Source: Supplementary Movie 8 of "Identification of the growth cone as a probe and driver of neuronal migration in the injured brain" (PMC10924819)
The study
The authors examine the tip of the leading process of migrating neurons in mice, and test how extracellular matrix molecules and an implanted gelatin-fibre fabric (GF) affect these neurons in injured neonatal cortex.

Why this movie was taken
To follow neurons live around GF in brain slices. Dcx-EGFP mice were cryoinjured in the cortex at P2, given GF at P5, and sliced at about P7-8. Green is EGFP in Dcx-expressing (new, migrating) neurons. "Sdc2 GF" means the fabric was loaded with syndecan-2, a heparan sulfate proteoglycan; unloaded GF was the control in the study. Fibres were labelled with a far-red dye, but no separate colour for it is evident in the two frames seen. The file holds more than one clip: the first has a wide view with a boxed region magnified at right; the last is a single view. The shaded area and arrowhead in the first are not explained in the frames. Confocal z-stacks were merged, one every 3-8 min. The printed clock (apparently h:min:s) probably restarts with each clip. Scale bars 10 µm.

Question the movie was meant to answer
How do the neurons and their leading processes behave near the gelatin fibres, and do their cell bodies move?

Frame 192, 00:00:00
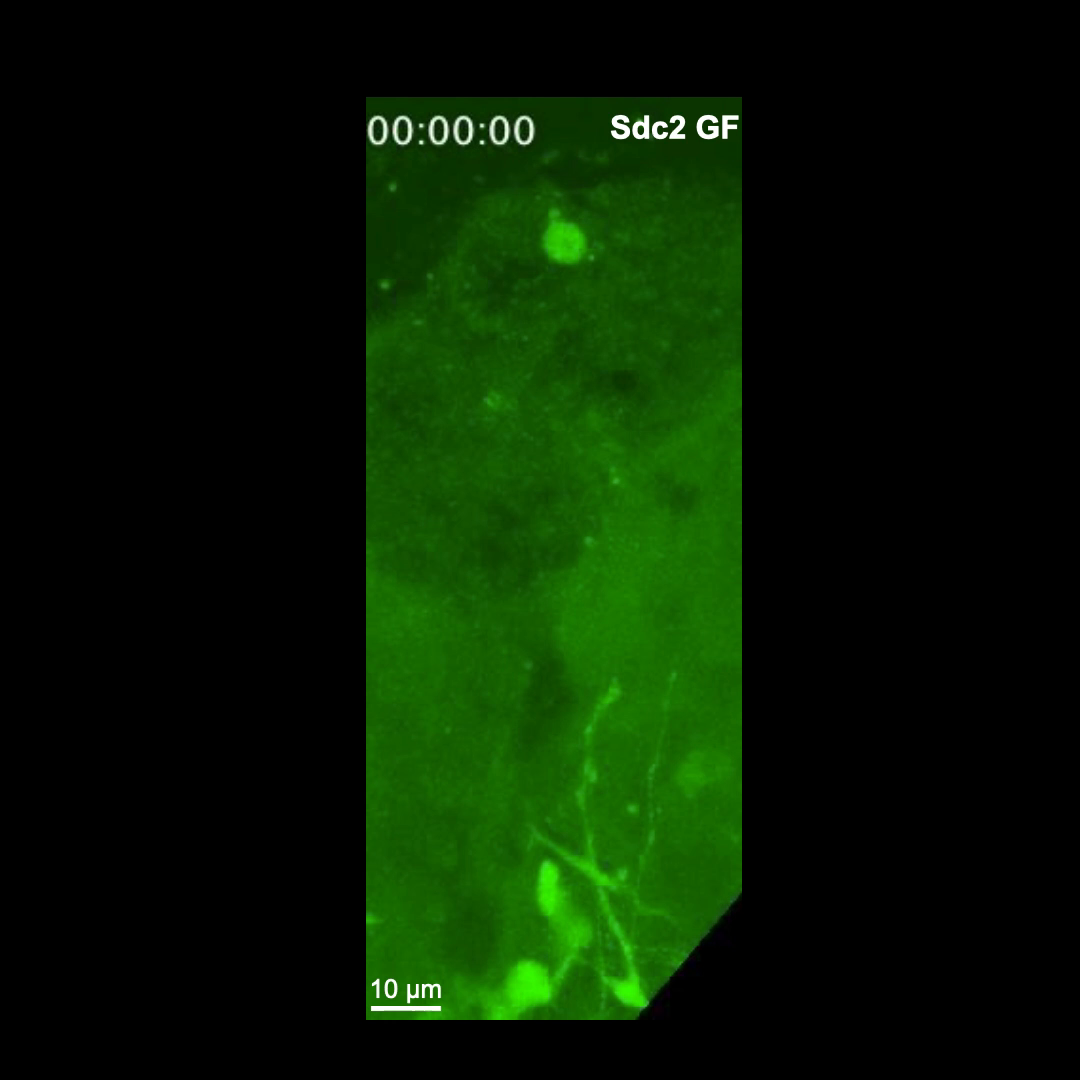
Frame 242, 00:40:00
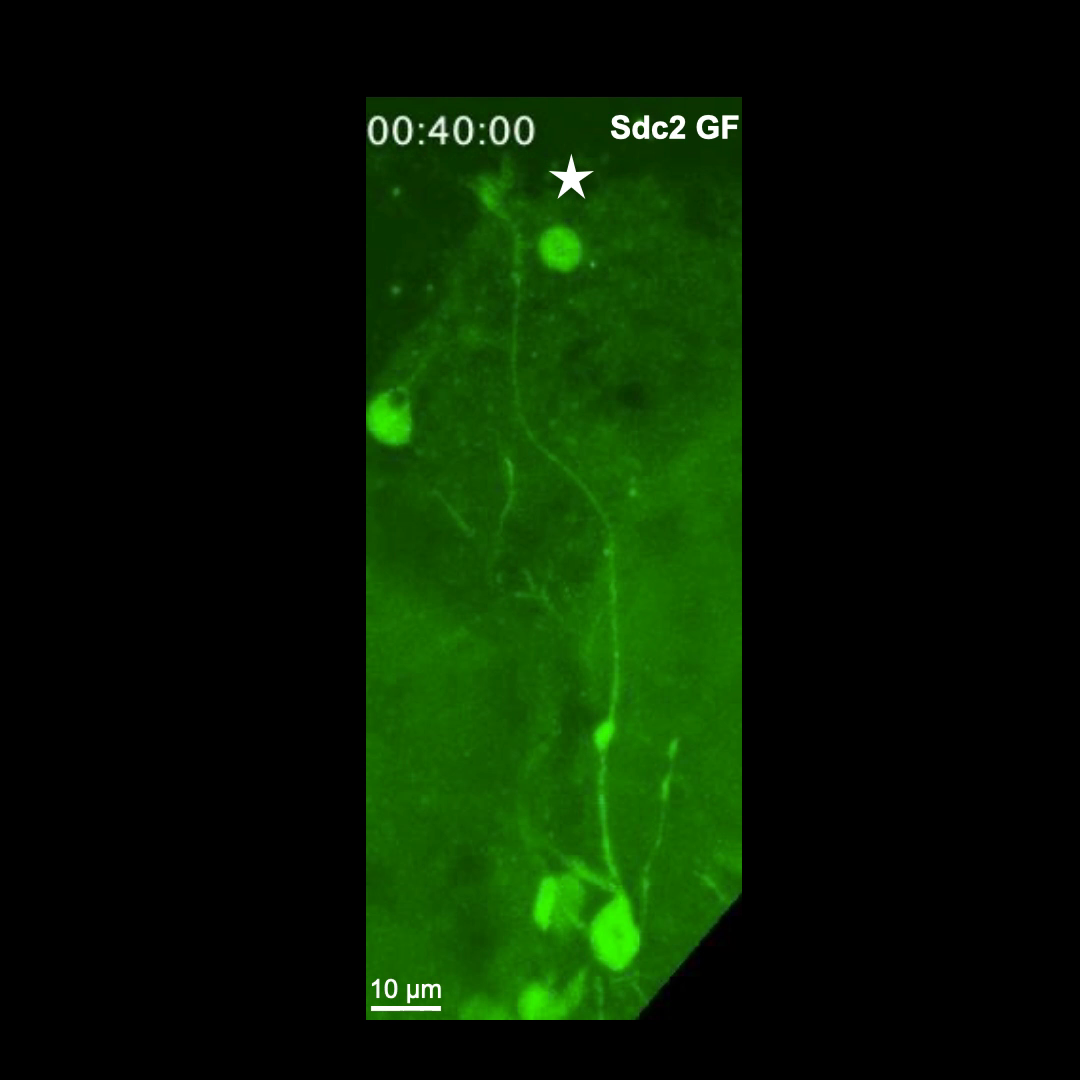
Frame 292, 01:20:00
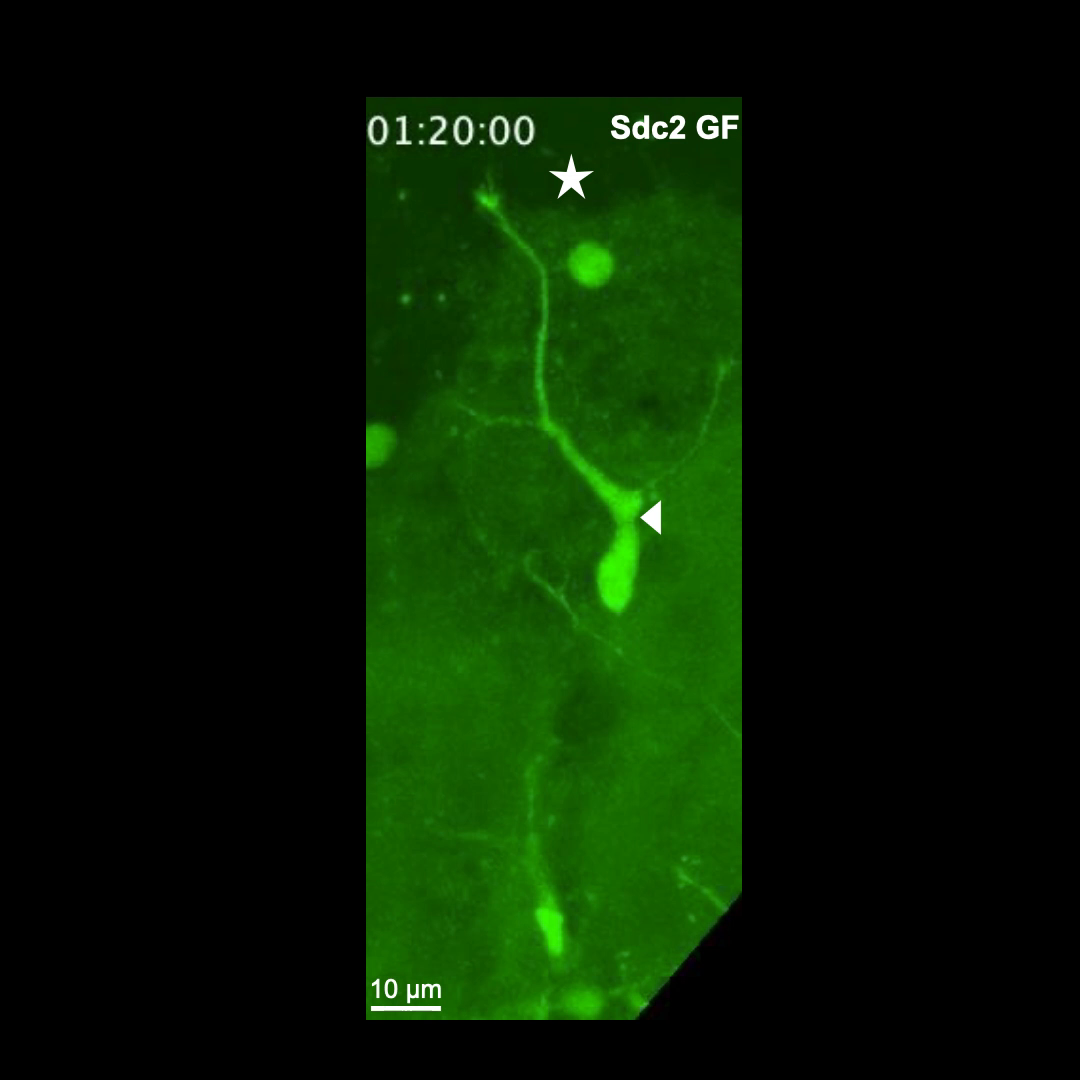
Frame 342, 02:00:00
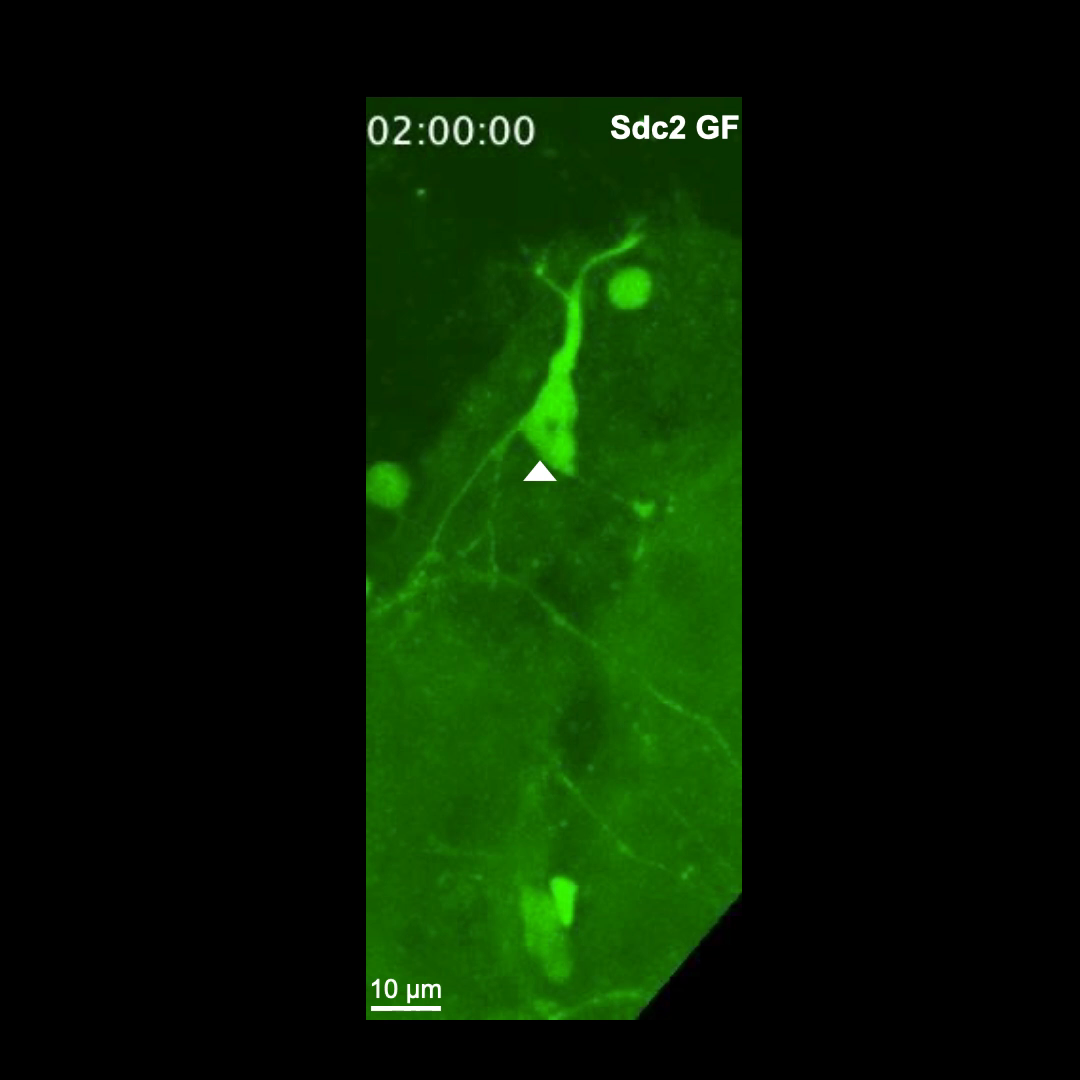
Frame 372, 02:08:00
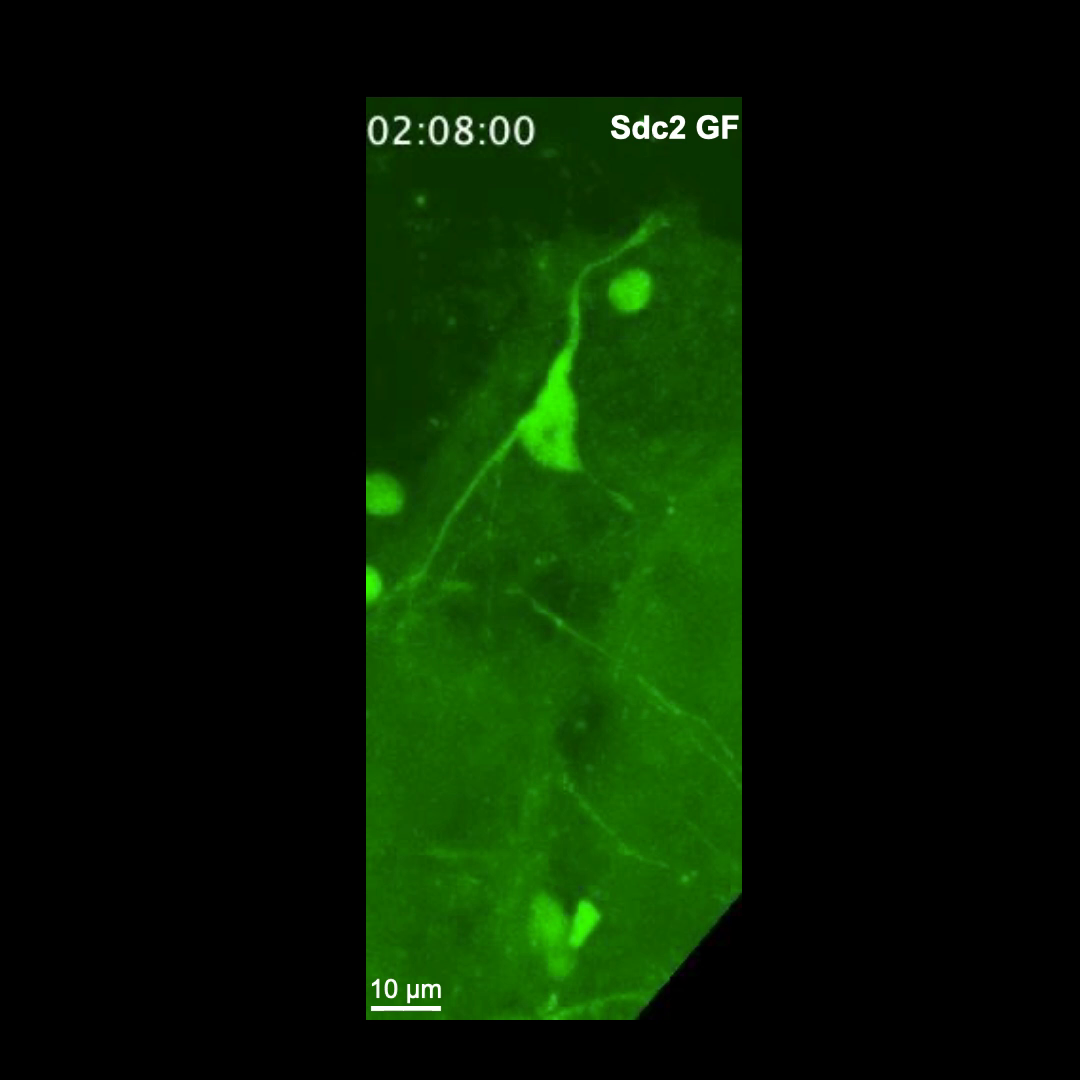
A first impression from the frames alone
Somal resting sites look predetermined: a fixed swelling, then a bend with a branch, then a branch point. Seen: the bead ahead of the soma stays at nearly one place from 0:24 to 0:48, and the soma later halts there at 1:04-1:12. The next dilation forms where the shaft bends, with a side branch emerging there by 1:12-1:20. The following jump ends at the origin of another side branch. Inference: stops may be set by points along the path where the process is anchored or branched, so the itinerary is written before the soma travels. Known work on interneurons has a swelling ahead of the nucleus, but a bead far ahead and fixed to one place suggests adhesion or a local obstacle as well as centrosome advance.

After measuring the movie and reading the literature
Cell body moves past a waiting bulge
In one migrating mouse neuron, a bulge formed and stayed in one place about 23 µm ahead of the cell body, which then slid past it and settled about 6 µm further on; this fits the known 'bulge first, cell body follows' cycle and does not show that stopping places are fixed in advance.

First, the limits. This is one cell with three stops, the last cut off by the end of the clip. The tests the idea needs, many cells, labels for centrosome or adhesion, and ablation of a branch, cannot be run on this file, and no other movie opened offers a usable case. The source paper already marks the two swellings in this cell.

What is there. The clip has one image every 8 minutes and the tissue drifts. After correction, the bead stays within 0.6 µm from 0:24 to 0:48, while a speck that was there before the process arrived stays equally still. The soma creeps forward 4.1 µm in the same images, so the gap closes: the bead is fixed to the tissue, not to the soma. Signal at that site grows about fourfold from 0:16, so it fills in place, about 23 µm ahead of the soma front. This part of the finding holds and favours the first reader.

The halt is looser than stated. The soma covers the bead site by 1:04 and lies wholly beyond it at 1:12, its resting centre about 6 µm further on and still creeping. At the bend, a twig is present at 1:04, before the dilation, and the soma rests 3-4 µm past the bend.

Do stops coincide with marks? For the soma centre, no better than chance: P 0.14 for the three chosen marks, 0.60 for all visible ones. The rear edge of the soma gives P 0.04 for the chosen marks, but that is one of twelve variants and fades when other marks are counted. The test would have caught stops placed within about 1 µm of the marks (power 1.00) but not a bias as loose as 6 µm (0.17). So exact stops at the marks are excluded; a loose bias is untested.

Explanation. Migrating neurons are known to swell ahead of the nucleus, move the soma in and start again. That accounts for the bead, the jump and the second dilation. This bead is further ahead and longer-lived than published interneuron means (13.1 µm, 10.5 min), though the cells and conditions differ. Why it stays put is unknown: adhesion and a tight gap are both open. Earlier work places adhesion release in the dilation and sees somata slide past adhesions.

The paper states that the cell body moved toward the swelling and shows this cell in Fig. 6j and Supplementary Fig. 7c. It was not found to discuss branches or fixed sites.

Verdict: the swelling is real and already reported; a preset itinerary is not supported.

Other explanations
1) Stops set in advance by anchored or branched points. The tests it needs (many cells; adhesion or centrosome label; branch ablation) cannot be run on this file. For: bead fixed to tissue while the soma crept 4 µm; twig precedes the dilation; rear edge of soma lies 2.4 µm from the 3 cues (P 0.04, uncorrected, post hoc). Against: centre overshoots the bead by 6 µm; centre test P 0.14 to 0.60; a lump at 774 (0:00-0:16) is not among the resting sites, though at 8-min sampling a brief pause there (soma at 796 at 0:56) cannot be excluded. About 8%.
2) Local obstacle or tight gap. For: a dark void beside the bead; soma two-lobed at the bend at 1:20-1:28. Against: nuclei deform while entering swellings anyway; no label for surroundings. About 15% as a contributor, compatible with the main account.
3) Drift or repeated-frame artefact: rejected for the bead (two landmarks; distinct time points only). Repeated frames do exaggerate stillness. Under 3%.
4) Bead belongs to another cell crossing in the merged z-stack: not formally excluded, but continuous with the shaft at 0:24-0:56. About 5%.

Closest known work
Nearest: PMC10924819 (source; passages and figures opened): same cell, same two swellings, soma moves toward them. Left over as new: only the measured fixity of one bead, the 6 µm overshoot and the (unsupported) branch link.
PMC7642122 (opened, passages): cortical interneurons; nucleokinesis 'starts with the extension of a cytoplasmic swelling into the leading process and ends with the translocation of the cell body into the swelling'; control soma-swelling distance 13.1 µm, translocation 14.9 µm, pauses 31 min; wild-type swelling lifetime 10.5 min. Differs: embryonic MGE interneurons; in the passages read, no test of stops against branch sites.
PMC5532600 (opened, passages): review; dilation forms, nucleus elongates, enters and replaces it, another forms.
PMC3062553 (opened, passages): SVZa neurons; clathrin vesicles in the dilation at contact points with the substrate, adhesions perhaps weakened before the soma moves; links dilation to adhesion release, not lasting anchorage.
PMC4289176 (opened, passages): granule neurons; the soma 'appears to slide past adhesions', consistent with an overshoot.
PMC11790904 (not opened, abstract opening in search): process extension raises membrane tension and triggers translocation.

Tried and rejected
Automatic path tracing left the faint shaft at 0:24-0:40; those rows were not used and a ridge profile replaced them. Phase correlation was contaminated by moving cells, so the round cell was used and checked against the 544 speck. The dark-void minimum jumped and was dropped as a landmark. The coincidence test uses y, not arc length, which understates distance on the oblique stretch after the bend. My first version called the stop test only low-powered; power is now measured. Movie 5 is too coarse for branches, Movie 7 is transmitted light, the Movie 2 Sdc2 cell has no discrete bead followed by a jump, Movie 9 neurons show little somal jumping.

